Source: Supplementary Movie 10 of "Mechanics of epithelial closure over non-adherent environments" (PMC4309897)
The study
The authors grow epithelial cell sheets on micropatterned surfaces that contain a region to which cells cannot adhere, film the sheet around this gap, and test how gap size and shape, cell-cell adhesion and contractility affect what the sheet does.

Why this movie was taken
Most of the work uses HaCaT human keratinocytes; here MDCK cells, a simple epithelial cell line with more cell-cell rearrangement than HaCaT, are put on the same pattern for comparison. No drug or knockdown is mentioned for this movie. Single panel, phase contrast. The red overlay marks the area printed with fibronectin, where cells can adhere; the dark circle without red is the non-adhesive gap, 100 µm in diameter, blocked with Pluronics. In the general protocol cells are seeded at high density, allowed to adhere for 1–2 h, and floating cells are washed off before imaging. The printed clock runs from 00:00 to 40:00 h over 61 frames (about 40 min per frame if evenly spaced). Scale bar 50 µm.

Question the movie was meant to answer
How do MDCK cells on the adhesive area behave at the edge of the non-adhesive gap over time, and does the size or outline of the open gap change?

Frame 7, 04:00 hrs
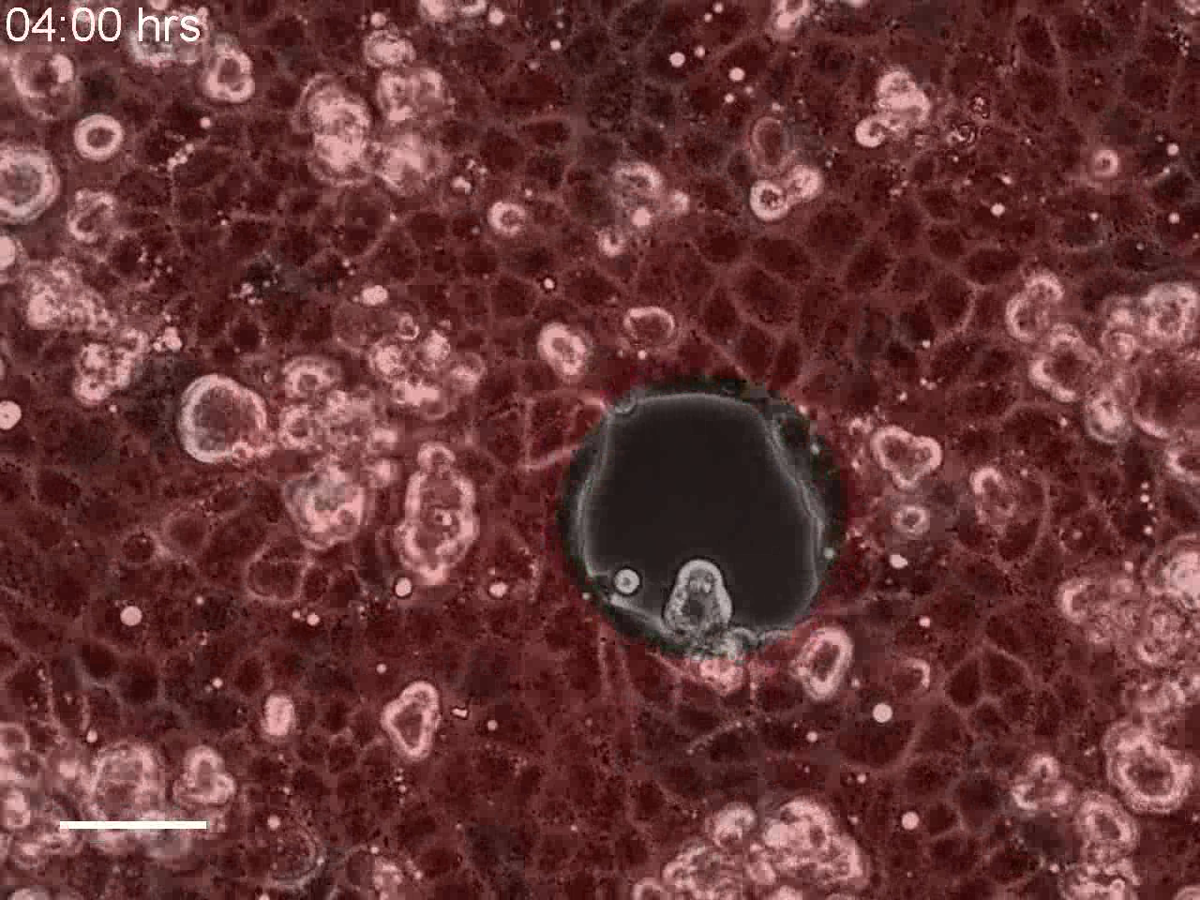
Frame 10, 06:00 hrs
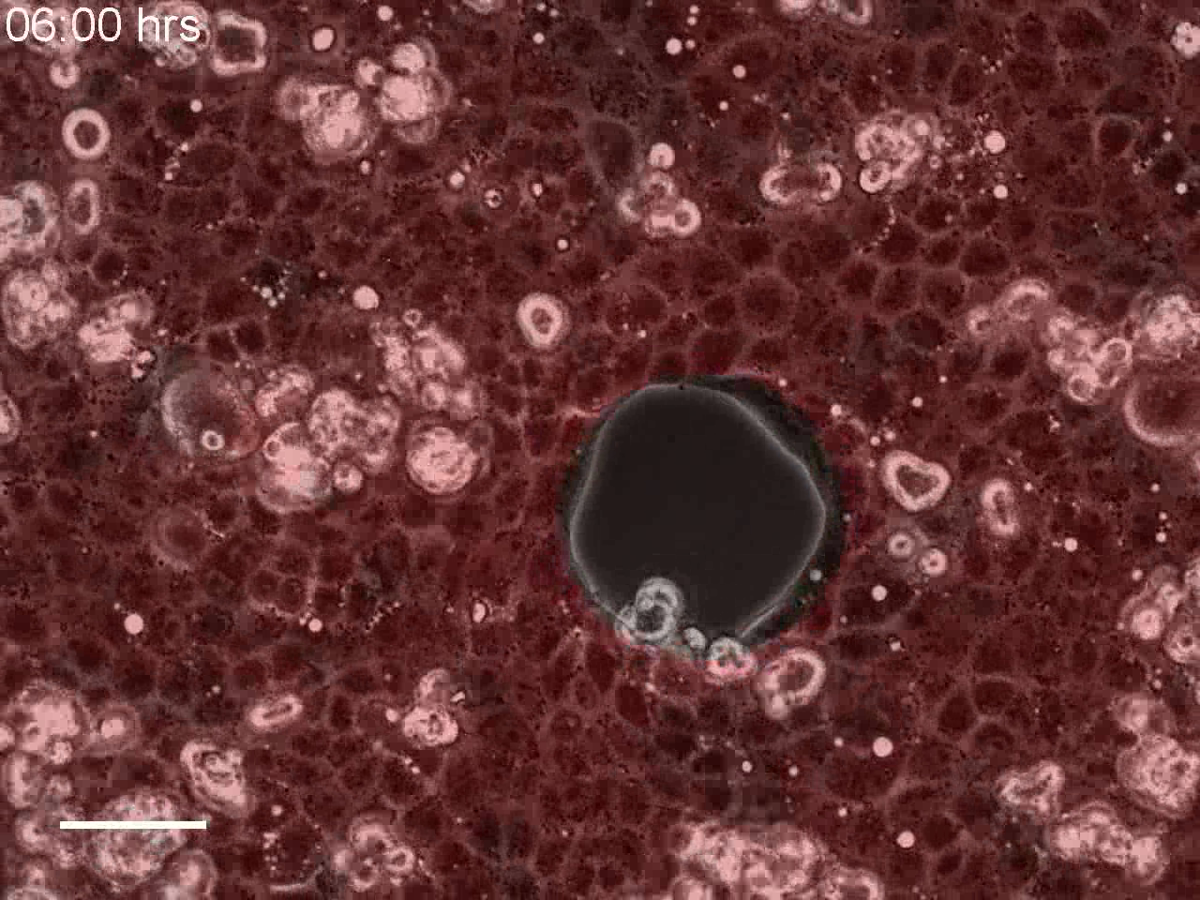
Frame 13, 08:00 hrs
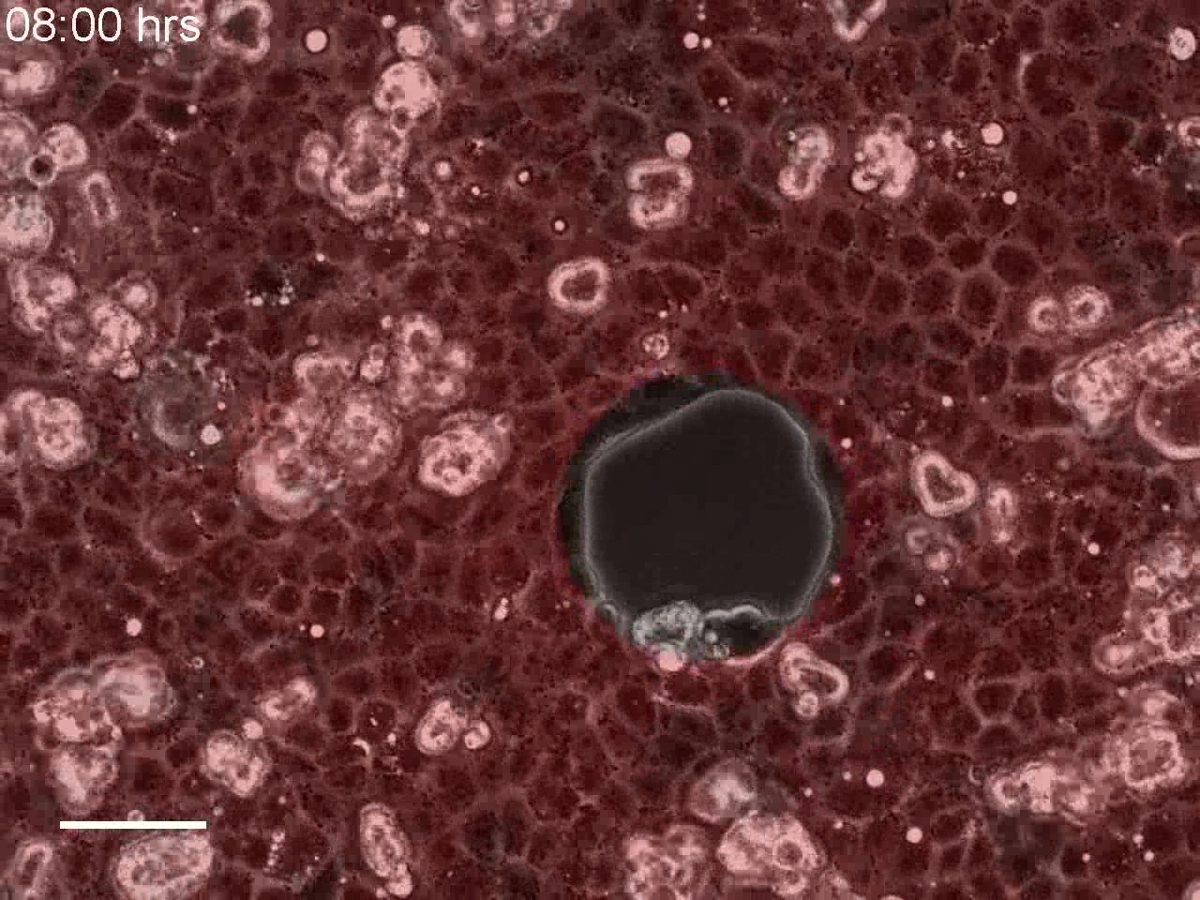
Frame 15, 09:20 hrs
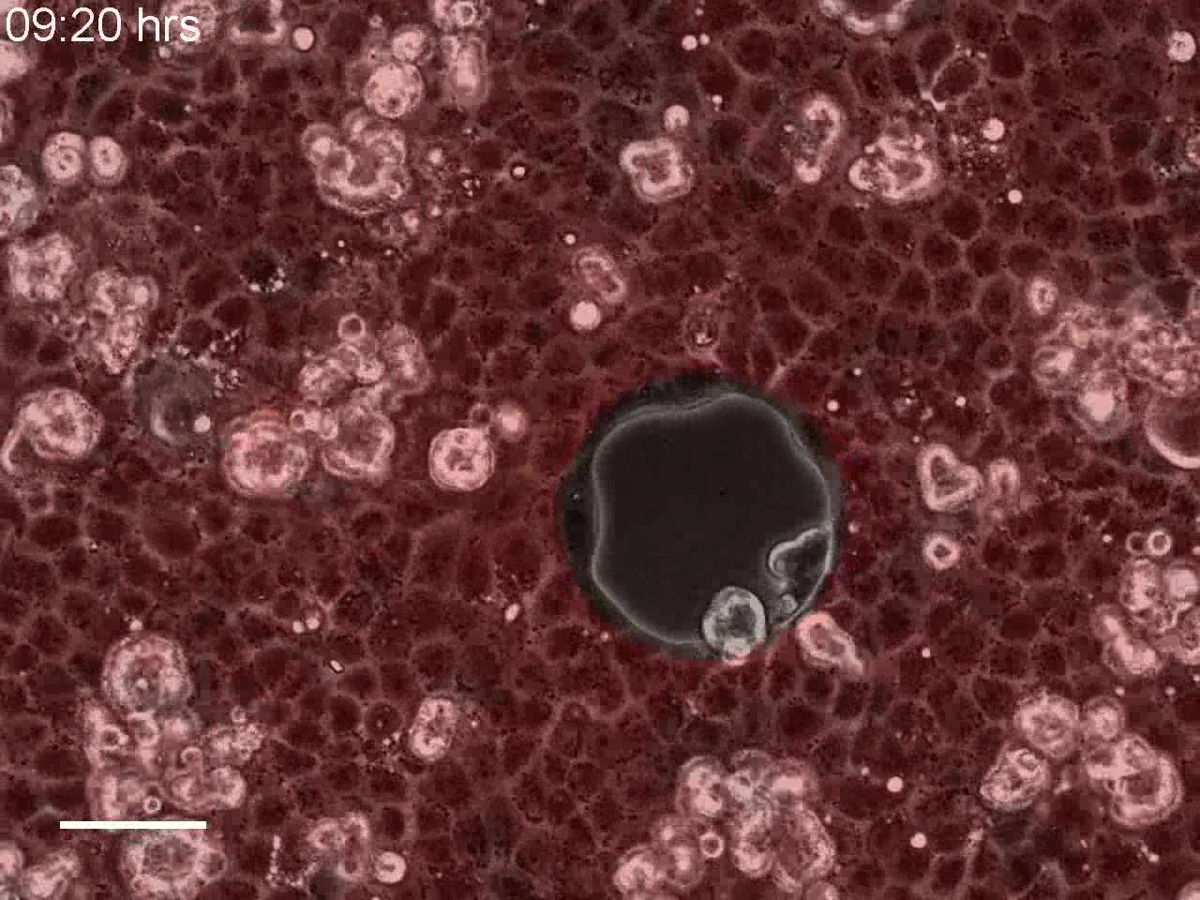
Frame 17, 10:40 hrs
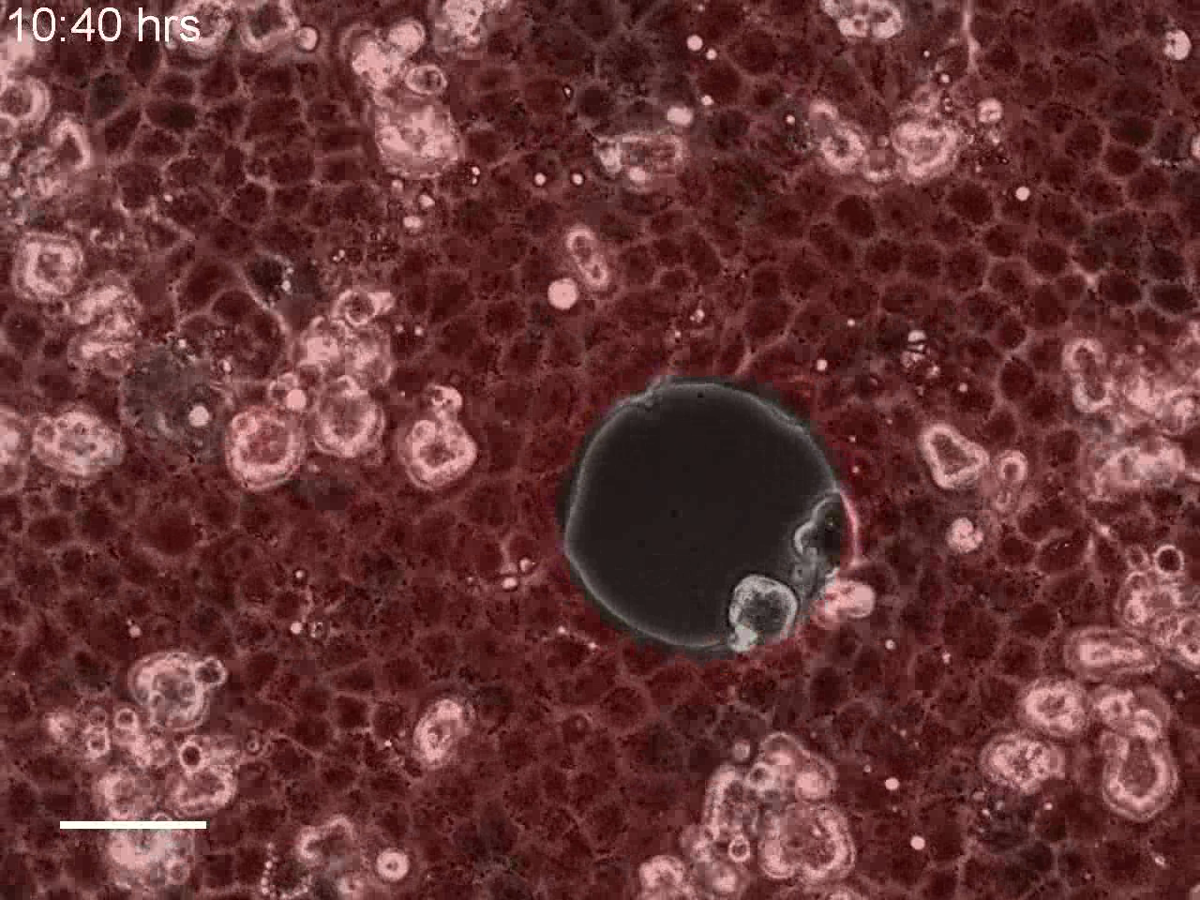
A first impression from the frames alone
A smooth round swelling sits on an apparent fibronectin defect, fades, seems to return, then collapses. Seen: a smooth round body about 25 µm wide sits on a substrate-fixed grey spot by 03:20-04:00. It becomes translucent by 06:00 and looks nearly flat by 09:20-10:00. A round outline returns at 11:20-12:00 and is replaced by granular, flat texture by 13:20-14:00. A small bright body on it looks ring-like at 05:20-06:40 and again around 12:00, but solid at 08:00-10:40 and from 13:20, which could be a change of height. Established: MDCK layers pump fluid basally and form domes that inflate and collapse, preferentially over weakly adhesive areas. Inference: this may be a small hydraulic dome cycling over an accidental non-adhesive spot in the same field as the open 100 µm gap. If so, the sheet sealed a small defect while failing at the large one. The notes do not discuss this site. A large rounded or dying cell that sinks and lyses is the main alternative.

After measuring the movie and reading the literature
A cell-sheet bulge seems to rise twice
At one spot in a kidney-cell sheet, a smooth round bulge about 25-30 µm wide flattened, a second outline then appeared briefly, and both were gone by 14 hours; it may be a small fluid blister of a known kind, but a swollen dying cell or hollow clump is not excluded.

This rests on one site, one movie, two raised phases and one bead. A z-section, fluid dye or pump blocker would be needed to show a blister, and none exists here. The one test of the substrate link that could be run went against it: 0 of 7 other weak-overlay patches swelled, one of them weaker still.

What is seen is real. A smooth round body sits by a static grey patch, fades, a second outline appears, and both go. Two corrections to the first reading apply. The patch is not bare: red excess stays at 37, against 52-54 nearby and 9 in the Pluronic gap. And the first body is not centred on it. At 04:00 it is about 24 µm wide across the patch's right border; by 06:40 its left rim has moved 26 px (9 µm) onto the patch and its brightness has dropped. By 08:40-10:00 the patch is a smooth grey disc. At 11:20-12:00 an outline 26-28 µm across stands inside it; by 13:20 the spot is granular.

The best evidence is a bright bead on the body: ring-like at frames 9-12, solid at 13-18, ring-like at 19-20, solid again from 21. In the ring-like frames 0 of 60 control bead-frames fall below 0.86, while the site bead reads 0.32-0.76. The change is therefore local. That the bead's support rose and sank is inference. Against a simple reading, the bead is still solid at frame 18 when the second outline is visible, a bright clump touches the site then, and another bead dipped with no swelling near it.

MDCK sheets are known to lift off low-fibronectin motifs and fluctuate in volume (PMC10329037) and to dome over non-adhesive circles (PMC10690596). I put a small dome at about 45%. The body is already there in the first frames as part of a loose clump, far earlier than the published 24-48 h, with a halo like other clumps and no visible cell outlines. Swollen dying cells, which turn granular the same way in α-catenin-knockdown HaCaT of this paper, and a hollow clump spreading into the sheet together are about as likely.

The idea that the sheet sealed a small hole while failing at the large one is not supported: from frame 3 the patch window is never textureless like the gap (SD at least 5.5 against 0.6-1.0).

The passages and figure examined in the source do not report this site. It is most likely ordinary MDCK behaviour.

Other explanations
1. Swollen, dying cells, two events (about 28%). For: α-catenin-knockdown HaCaT in the same paper show smooth round balloons that turn granular within about 1-2 frames, like f19 to f21 here. Against: the first fade takes about 3-4 h, and two deaths are needed at one place under one bead.
2. Hollow aggregate or cyst from the loose clumps that settles and spreads into the sheet, then an unrelated second event such as the adjacent clump lifting or lensing the bead (about 24%). For: body is part of a cluster at f1-3, thick halo, spreads leftward while dimming; a mobile smooth sphere persists at the right edge; a clump touches the site at f18-20. Against: does not itself explain the second outline inside the patch.
3. Closing rim of a small hole (about 2%). From f3 on, the tested interior window never has gap-like texture (SD at least 5.5 against 0.6-1.0).
4. Field-wide focus or overlay artefact (about 1%). Rejected by control beads and the constant overlay.

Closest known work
PMC10329037 (passages opened), nearest: MDCK on low-fibronectin motifs surrounded by high fibronectin form a flat sheet, delaminate spontaneously after 24-48 h into fluid-filled lumens that follow the motif, and fluctuate in volume. Same: cell line, reduced rather than absent fibronectin, fluctuating inflation. Differs: designed motifs on soft gel, lumen shown in 3D, later onset. What is left as new: at most an earlier, smaller, accidental instance, unproven.
PMC10690596 (passages opened): domes on 95 µm non-adhesive MPC-polymer circles surrounded by fibronectin; reviews doming by apicobasal fluid pumping since 1969 and slow fluctuation. Differs: larger designed spots, AFM.
PMC4309897 (source, passages opened): same movie, gap closure only.
From memory, not opened: Latorre 2018, Lever 1979, Nier 2015.

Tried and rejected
Automatic bead tracking by brightest pixel failed (it wandered); replaced by hand-seeded centroids checked against an independent detector. Whole-patch brightness and SD were contaminated by neighbouring clumps; replaced by a small interior window. Another bead near (301,30) dipped to 0.70-0.89 at f23-26 with no outline around it: such dips can occur without a visible swelling, which weakens the bead as proof. Open-hole reading tested and rejected. No repeat swelling recognised at the site in even frames 26-60. Other weak patches tested: 0 of 7 clearly in view; patches under the clock, the scale bar and several smaller ones were not scored.

